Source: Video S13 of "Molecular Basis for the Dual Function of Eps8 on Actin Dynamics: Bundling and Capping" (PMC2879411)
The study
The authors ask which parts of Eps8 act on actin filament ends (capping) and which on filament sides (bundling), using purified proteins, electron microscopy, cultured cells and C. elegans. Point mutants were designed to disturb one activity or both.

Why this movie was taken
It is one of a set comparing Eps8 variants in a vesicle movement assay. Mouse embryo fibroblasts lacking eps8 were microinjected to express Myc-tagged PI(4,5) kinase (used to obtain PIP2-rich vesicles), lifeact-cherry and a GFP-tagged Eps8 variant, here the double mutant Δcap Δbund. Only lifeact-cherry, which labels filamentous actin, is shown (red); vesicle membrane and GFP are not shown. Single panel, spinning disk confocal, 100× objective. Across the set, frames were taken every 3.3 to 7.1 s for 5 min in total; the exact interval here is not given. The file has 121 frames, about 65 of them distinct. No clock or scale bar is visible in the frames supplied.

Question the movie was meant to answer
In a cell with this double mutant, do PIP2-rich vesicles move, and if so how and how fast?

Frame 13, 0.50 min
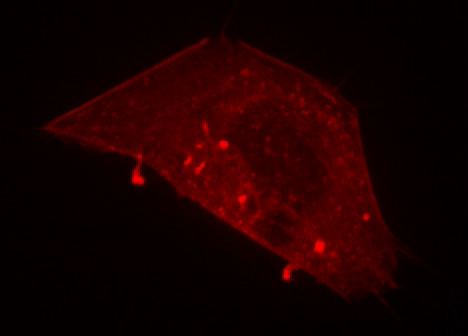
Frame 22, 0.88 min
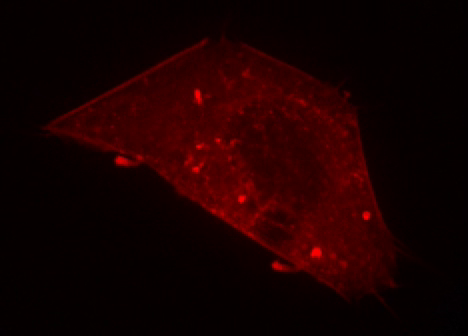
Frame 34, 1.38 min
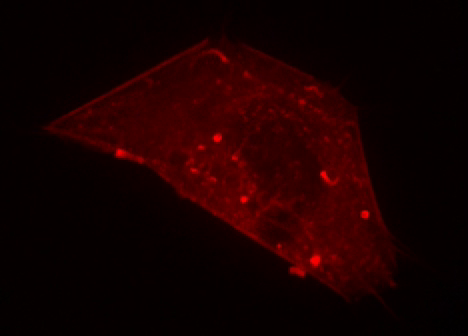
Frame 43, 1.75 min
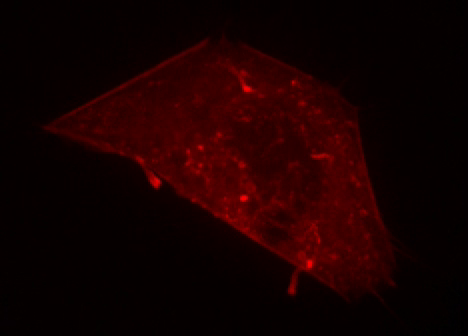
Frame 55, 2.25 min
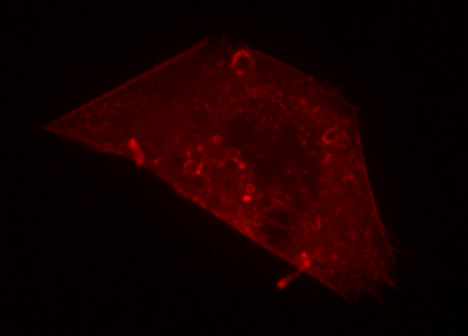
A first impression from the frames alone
One nearly fixed site flashes with actin repeatedly, roughly once a minute. Seen: actin at almost the same place is bright around 0.5 min (possibly a different body), again at about 1.25–1.54, faint at 1.71–2.12, bright at 2.42–2.54, dim at 3.00–3.12, bright at 3.25–3.42, dim through about 4.1 with at most a weak recovery near 4.25–4.54, and bright again at 5.00. A second bright spot a short distance away stays bright throughout, which argues against whole-field bleaching or stage focus drift. The body is briefly crescent- or ring-like (1.25). Established: actin can assemble and disassemble in repeated flashes on phagosomes and other endomembranes. Inference: the vesicle may run an excitable nucleation cycle (PIP2 and N-WASP activation, then delayed inhibition or lipid depletion) instead of continuous propulsion. The notes record rebrightening but not a possible rhythm.

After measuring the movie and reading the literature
One actin spot in a fibroblast repeatedly relights
In a mouse fibroblast full of actin-propelled vesicles, actin at one small wandering spot beside the nucleus brightened and faded about four times in five minutes, but only one spot in this cell did so, a regular beat could not be shown, and we cannot prove it was one vesicle throughout.

Vesicles rich in PIP2 recruit actin nucleators and are usually described as rocketing on comet tails. The first reader saw an actin spot at the rim of the perinuclear granular domain that stays put and flashes about once a minute.

What cannot be settled comes first. There is no membrane channel and no z-stack, so whether this is one vesicle, and whether it moves in depth, is untested. The rhythm was tested and not established: intervals are about 0.9, 1.1, 0.9 and 1.5 min, with p=0.07 by autocorrelation and p=0.21 for interval regularity.

The rebrightening itself is real, in one body of the 14 long-lived near-fixed ones in this cell. After removing repeated frames and correcting for bleaching, the signal peaks near 0.5, 1.45, 2.5, 3.4 and, weakly, 4.9 min, changing about fourfold overall. A steady neighbour varies by 6% and, like image sharpness, does not follow it. None of 393 tracks started at random places in this cell gave as many flashes. However, a fixed wide window ranks the place only in the top 10%, because passing comets also swing the signal.

The description needs correcting. A comet occupies the place at the first peak; the body wanders about 12 by 15 px; one flash is a 10 px comet-like glide.

The best reading is intermittent propulsion: a vesicle builds an actin shell, sometimes creeps, and loses the shell. A crescent around a darker centre fits, and nothing bright approaches before flashes 3 and 4. Against it, the remnant near 2.0-2.2 min is no stronger than its surroundings, a second spot lies close before flash 2, and step size does not follow brightness. Successive visitors and depth motion remain open.

In the companion movies, no body showed three convincing flashes, but one in Video S9, with wild-type Eps8, brightened fully twice at one place. So nothing links this to the mutant. Automatic counts give three or more peaks in 36 of 85 tracks there; those I inspected were otherwise mostly comet traffic.

The source paper measures speed and localisation and does not mention flashing. Repeated actin flashes are established on phagosomes: in the Cryptococcus study they last nearly five minutes. This is at most a smaller, faster instance of a known kind. Recording z-stacks with a PIP2 probe for 10-20 min would decide it.

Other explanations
1) Different vesicles or comets visit the same place (about 25%). For: a comet occupies the place at 0-0.46 min; a neighbour is close before flash 2, and identity at 1.96-2.21 min is unproven; multi-peak tracks are common in the comet-dense movies, 36 of 85. Against: no arrival seen before flashes 3 and 4, and random tracks in this cell do not reproduce it, 0 of 393.
2) The body moves in depth (about 18%). For: single confocal plane, no z-stack, sectioning would cut total intensity. Against: whole-field focus is excluded; width does not grow consistently in troughs (flux/width r=-0.26); shape changes. Not excluded.
3) Bleaching, display, drift or repeated frames (about 2%): bleaching is smooth and corrected, late drift <0.2 px, repeats removed.
4) A regular ~1 min excitable oscillator is a sub-case of the best explanation, about 12%; both rhythm tests failed to support it.

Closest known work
Nearest: PMC2920849 (opened): actin repeatedly polymerises on Cryptococcus phagosomes in macrophages, WASP-Arp2/3 dependent, mean flash 285 s, median three flashes in 18 h; it cites Yam and Theriot 2004 and Liebl and Griffiths 2009 for Listeria and bead phagosomes (not opened). Same: repeated actin assembly and loss on one endomembrane body. Left as new here: a small body in a PI(4,5)-kinase-expressing fibroblast, ~1 min spacing, with a brief comet-like glide, in one instance. PMC5056443 (opened): actin cycles over mitochondrial groups, 3-5 min on, 14 min per round. PMC3236215 (opened at passages): PIP5K-induced comets and dynamin2; length and speed. PMC2921345 (opened at passages): motile N-WASP vesicles with comet tails; no flashing in the passages returned.

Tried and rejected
Whole-field focus loss, drift, bleaching. Rhythm: not significant by two tests. Flash/step link: none. Fixed-aperture ranking: only top 10%. Blind grid and body tracking in S9-S12: many multi-peak traces, mostly traffic on inspection; my first view that S9 had no repeat was changed after full-rate viewing. Trough remnant test: supportive in late troughs, not at ~2.0-2.2 min. Literature searches found phagosome and mitochondrial cycles only; the index covers openly licensed papers.

